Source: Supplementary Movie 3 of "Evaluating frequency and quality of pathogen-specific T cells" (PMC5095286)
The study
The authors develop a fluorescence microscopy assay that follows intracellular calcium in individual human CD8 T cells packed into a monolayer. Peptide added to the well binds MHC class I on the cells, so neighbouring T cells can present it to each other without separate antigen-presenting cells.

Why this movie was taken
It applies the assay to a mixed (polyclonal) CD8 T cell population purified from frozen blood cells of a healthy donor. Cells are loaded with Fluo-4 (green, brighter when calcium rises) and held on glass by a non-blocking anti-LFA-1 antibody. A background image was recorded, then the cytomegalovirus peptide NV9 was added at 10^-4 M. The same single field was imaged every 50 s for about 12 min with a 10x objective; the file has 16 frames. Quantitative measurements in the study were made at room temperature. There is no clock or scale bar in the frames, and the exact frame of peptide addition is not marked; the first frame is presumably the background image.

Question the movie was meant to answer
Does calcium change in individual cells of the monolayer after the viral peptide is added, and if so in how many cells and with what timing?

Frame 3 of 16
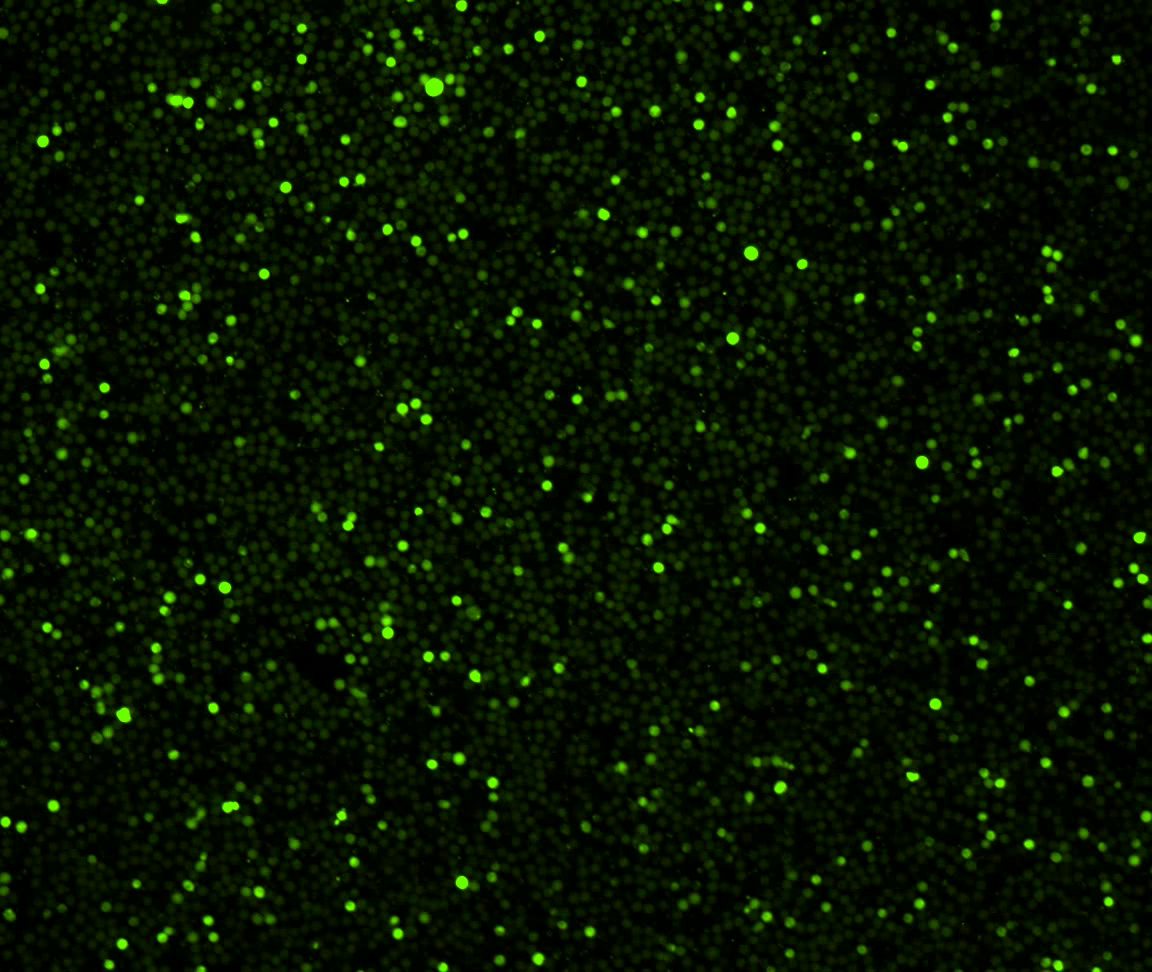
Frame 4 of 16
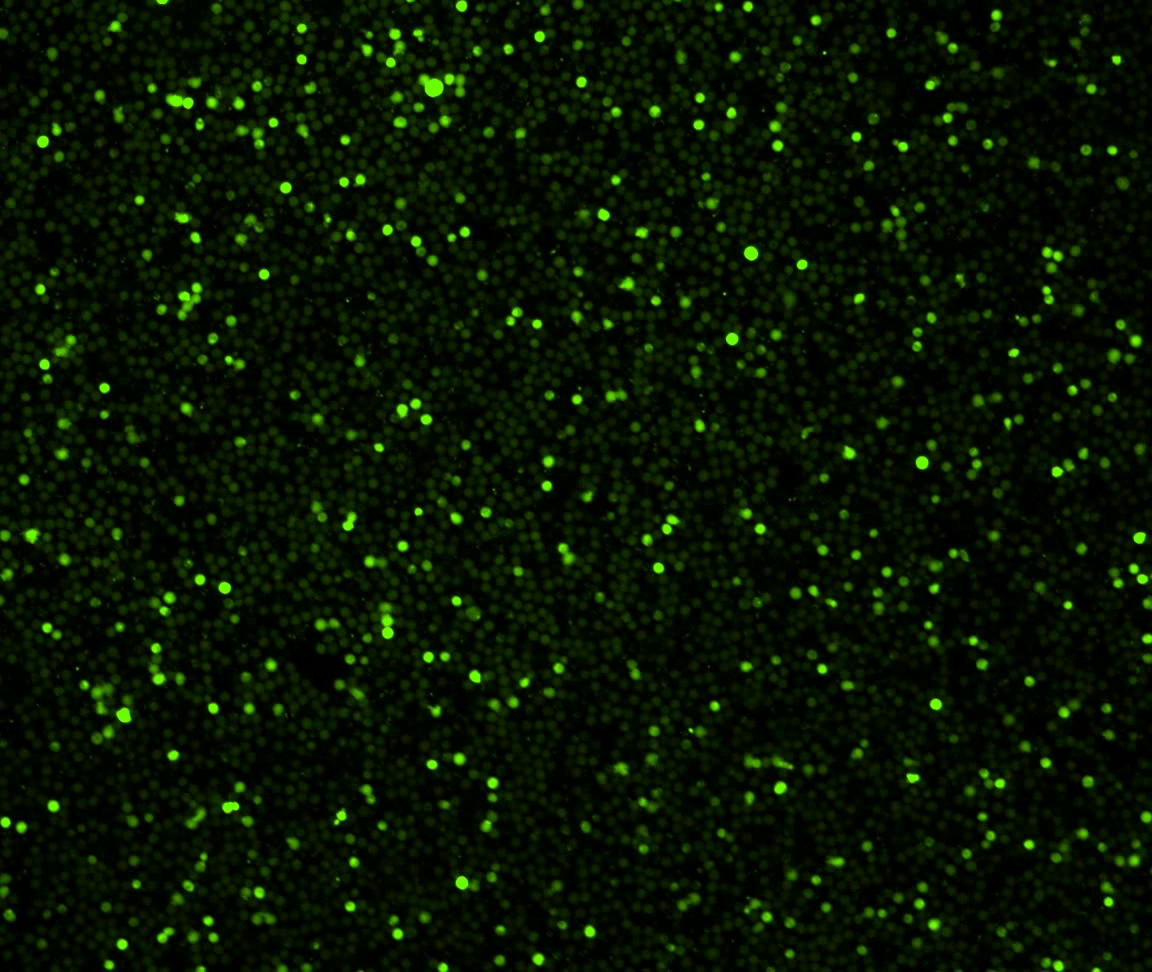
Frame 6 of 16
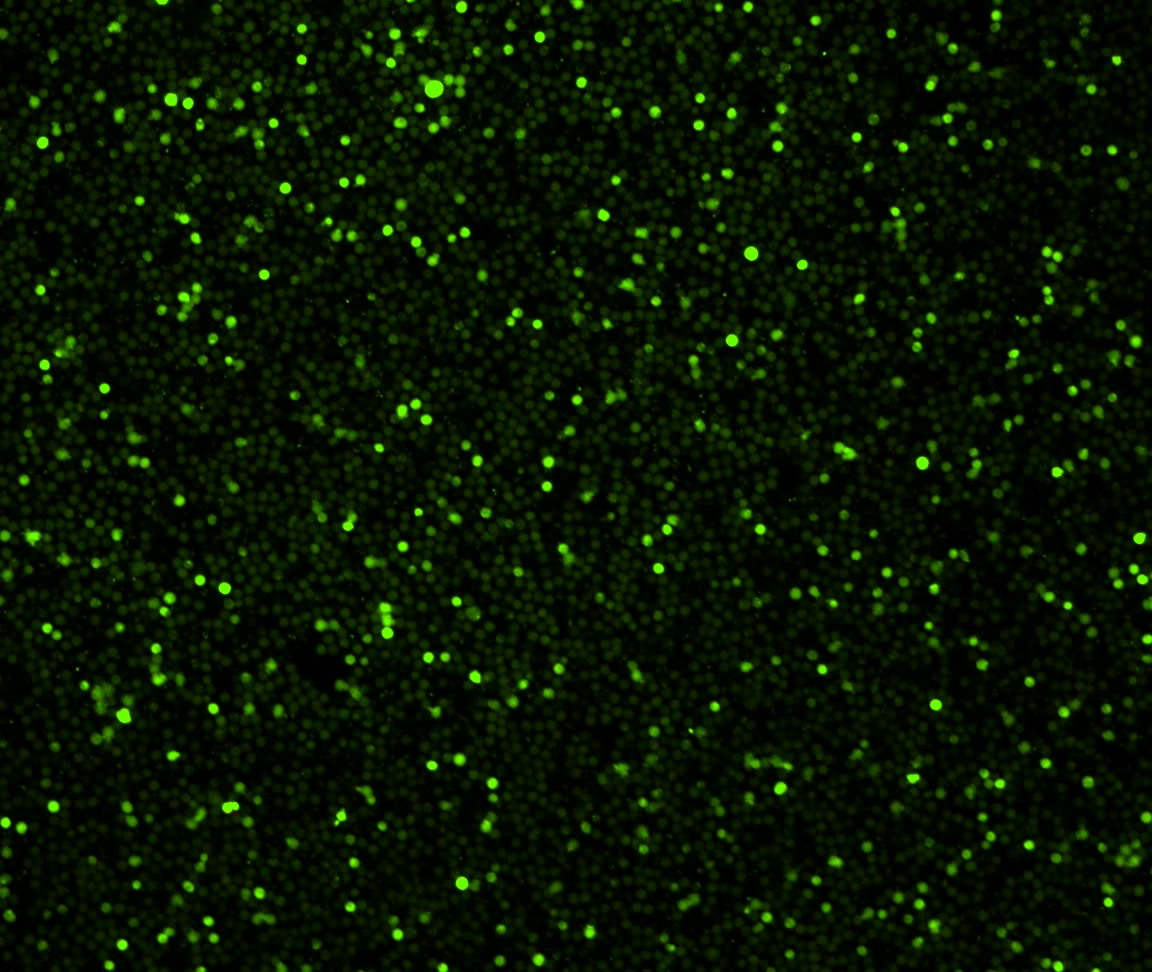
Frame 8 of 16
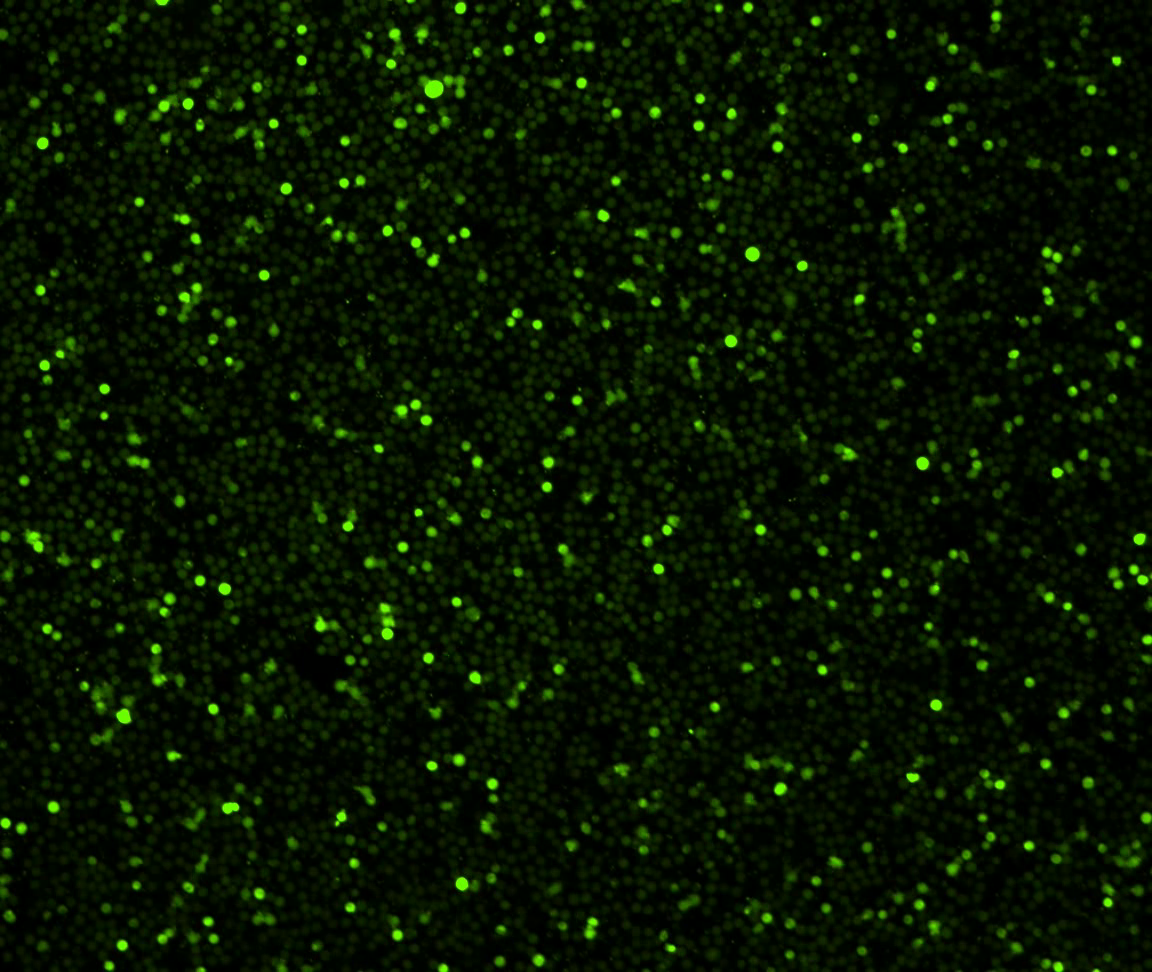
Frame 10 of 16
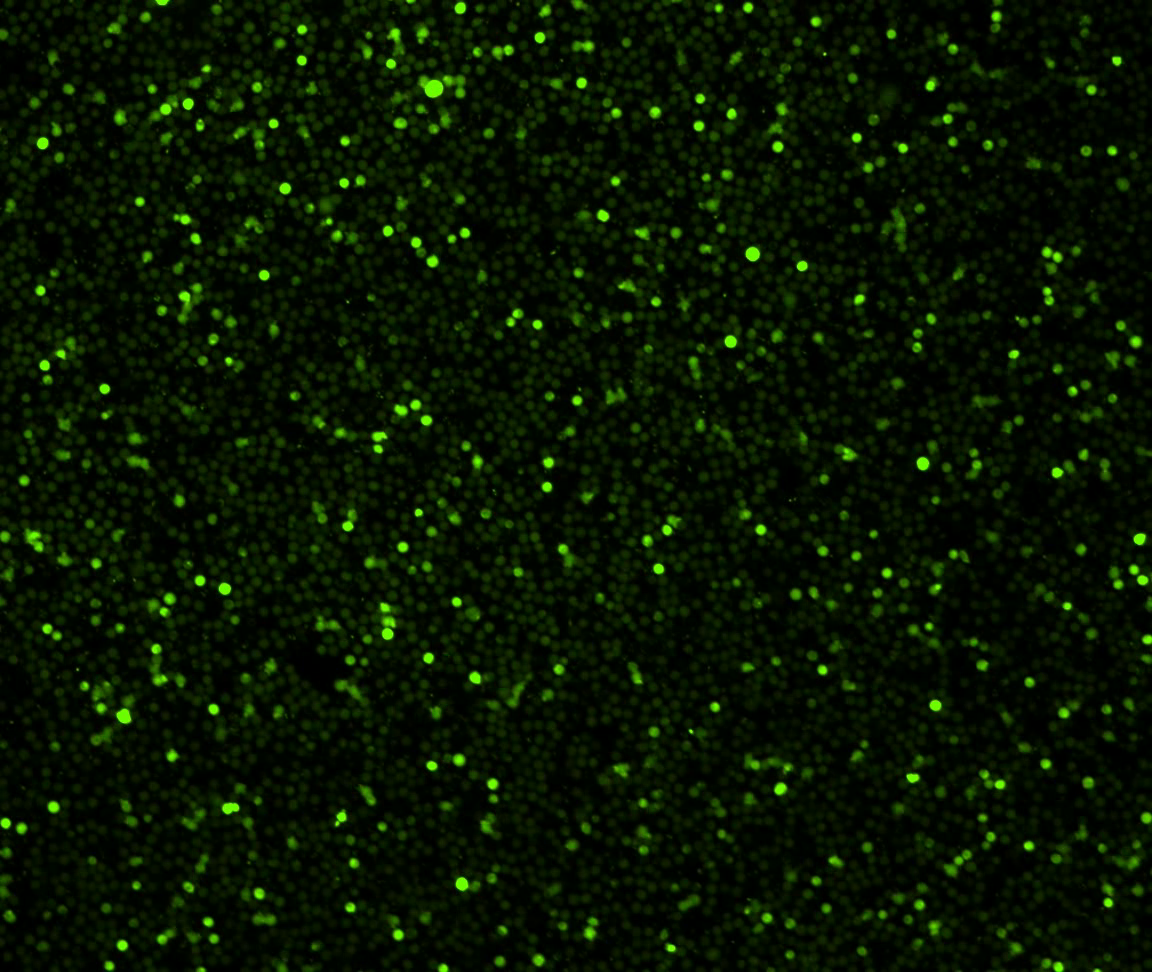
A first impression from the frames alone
Responders spread and elongate after calcium rises, while cells bright from the start stay round. Seen: responders are mainly round at frame 3. Many become drawn out, branched or irregular from about frame 4 to frame 10 and then change little, while cells bright from frame 1 keep sharp round outlines in the same images, so defocus alone does not explain it. Established knowledge: receptor engagement drives actin-dependent spreading, and LFA-1 engagement promotes it. Inference: shape could be a second, dye-independent readout of genuine activation, and could separate receptor responders from damaged bright cells. Thinning may also explain part of the fall in peak signal.

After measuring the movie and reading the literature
Many virus-responding T cells lose their round shape
In donor blood T cells given a viral peptide, many of the cells whose calcium rises spread out or elongate over the next few minutes, while most quiet neighbours and cells bright from the start stay round.

What cannot be tested here comes first. No inhibitor, ionomycin, other coating or membrane dye was filmed, so the cause of the shape change is inference.

What is seen is clear. When the viral peptide reaches this layer of blood CD8 T cells, a minority raise calcium. Most are discs when they light up; over the next frames many become drawn out, forked or star-shaped between neighbours that remain discs. Among isolated cells followed for 12 frames, 69 of 97 responders elongated or enlarged past a simple cut, against 11 of 180 cells bright from the start and 8 of 123 unsaturated ones. About 1,700 quiet cells did not shift. Focus, dimming and saturation therefore do not explain it. Overlap of neighbouring responders happens in clusters, but 92 isolated cells with no gain in total signal elongated equally.

The second healthy-donor movie repeats the result (98 of 153 against 5 of 116). The patient movie does not do so cleanly: one contour shows a shift (13 to 27 of 111), the other none (5 to 5 of 26).

Timing supports the first reader only in part. In the main movie, calcium peaks one frame after onset and shape reaches half its change at three to four frames. In Movie 5, sampled faster, the two are nearly concurrent. Some late responders are already slightly irregular before they light up. Shape change develops after calcium onset; it is not shown to lag the peak.

Spreading may explain about half of the fall in peak brightness in the main movie and a quarter in Movie 5.

The filmed clone is the interesting contrast: calcium rises, yet 31 of 1,574 initially round cells pass the cut that 66 of 221 pass in Movie 5, and rescaling for cell size does not close the gap. Calcium alone was not sufficient in that movie. Cell history, crowding, peptide and loss of merged outlines remain confounded.

The best explanation is antigen-triggered spreading or polarisation. The parts of the paper I read do not discuss it, although irregular responders are visible in Figure 5 and shape is named as a possible gate. Supplementary Figures 5 and 7 plot counts and intensity only. Calcium with spreading is already described on bilayers and elongation on dendritic cells. What is left is a new setting with internal controls. As a readout, shape could support a positive call but not exclude one: 28 of 97 responders fall below the cut, and gates expecting round objects might lose others.

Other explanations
Overlap of round cells lighting in turn: real in clusters, but 92 of 97 isolated main-movie cells had no gain in summed signal and still went 1.09->1.32. About 7% as the main cause; two cells lighting together at onset cannot be excluded cell by cell.
Focus drift, dimming or saturation: 8 of 123 unsaturated bright cells meet the cut against 69 of 97 responders; quiet cells flat in the main movie. About 3%. Local defocus as a cell flattens remains possible and would itself be a shape change.
Dye or calcium redistribution in an unchanged cell: growth beyond the footprint argues against, though neighbour light may add to it. About 3%.
Shape change first, signalling second: early responders are round at onset; late main-movie responders (7 of 39 above 1.4) and patient cells (40 of 202) the frame before onset leave it open for some. About 7%.
Renewed crawling rather than synaptic spreading: a variant of the main explanation; centroid shift is small (median 1.7 px), but the two cannot be separated at 10x.

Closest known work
Nearest: PMC7910839 (opened): single mouse T cells on peptide-MHC bilayers; half-maximal calcium and contact area concur, with high calcium at low area but not the reverse. Same: spreading accompanies or follows calcium. Differs: bilayer and contact area, not outline; no crowded layer or non-responding neighbours.
PMC4549951 (opened): CD4 T cells on dendritic cells become elongated-flattened (15%) or round-flattened (52%), the elongated form with weaker calcium. Differs: here elongation does not track peak brightness.
PMC9616955 (opened): CD8 T cells on bilayers form synapses or migratory kinapses after initial spreading. Differs: no calcium-aligned shape in a monolayer in the passages read.
PMC10917351 (listing only): antigen specificity from calcium traces.
Left as new: the same-field, calcium-aligned count in a mixed human CD8 monolayer with self-presentation, with quiet and always-bright cells as controls. The behaviour itself is known.

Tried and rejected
Solidity: changes tiny in the main movie (0.971->0.966) and absent in Movie 5 (0.971->0.971, p=0.2), so "branched" rests on the eye.
Movie 2 as shape control: quiet aspect ratio already 1.28; unusable.
Patient movie as a clear repeat: withdrawn after the followed half-maximum outlines gave 5 -> 5 of 26.
A general lag of shape behind peak calcium: withdrawn, because Movie 5 does not show it.
Peak brightness predicting shape: none. Earlier onset with more elongation: rho -0.23 (p=0.03) and -0.15 (p=0.06), too weak.
Clone difference as a cell-size effect: rescaling raised the rate only to 53 of 1,454.

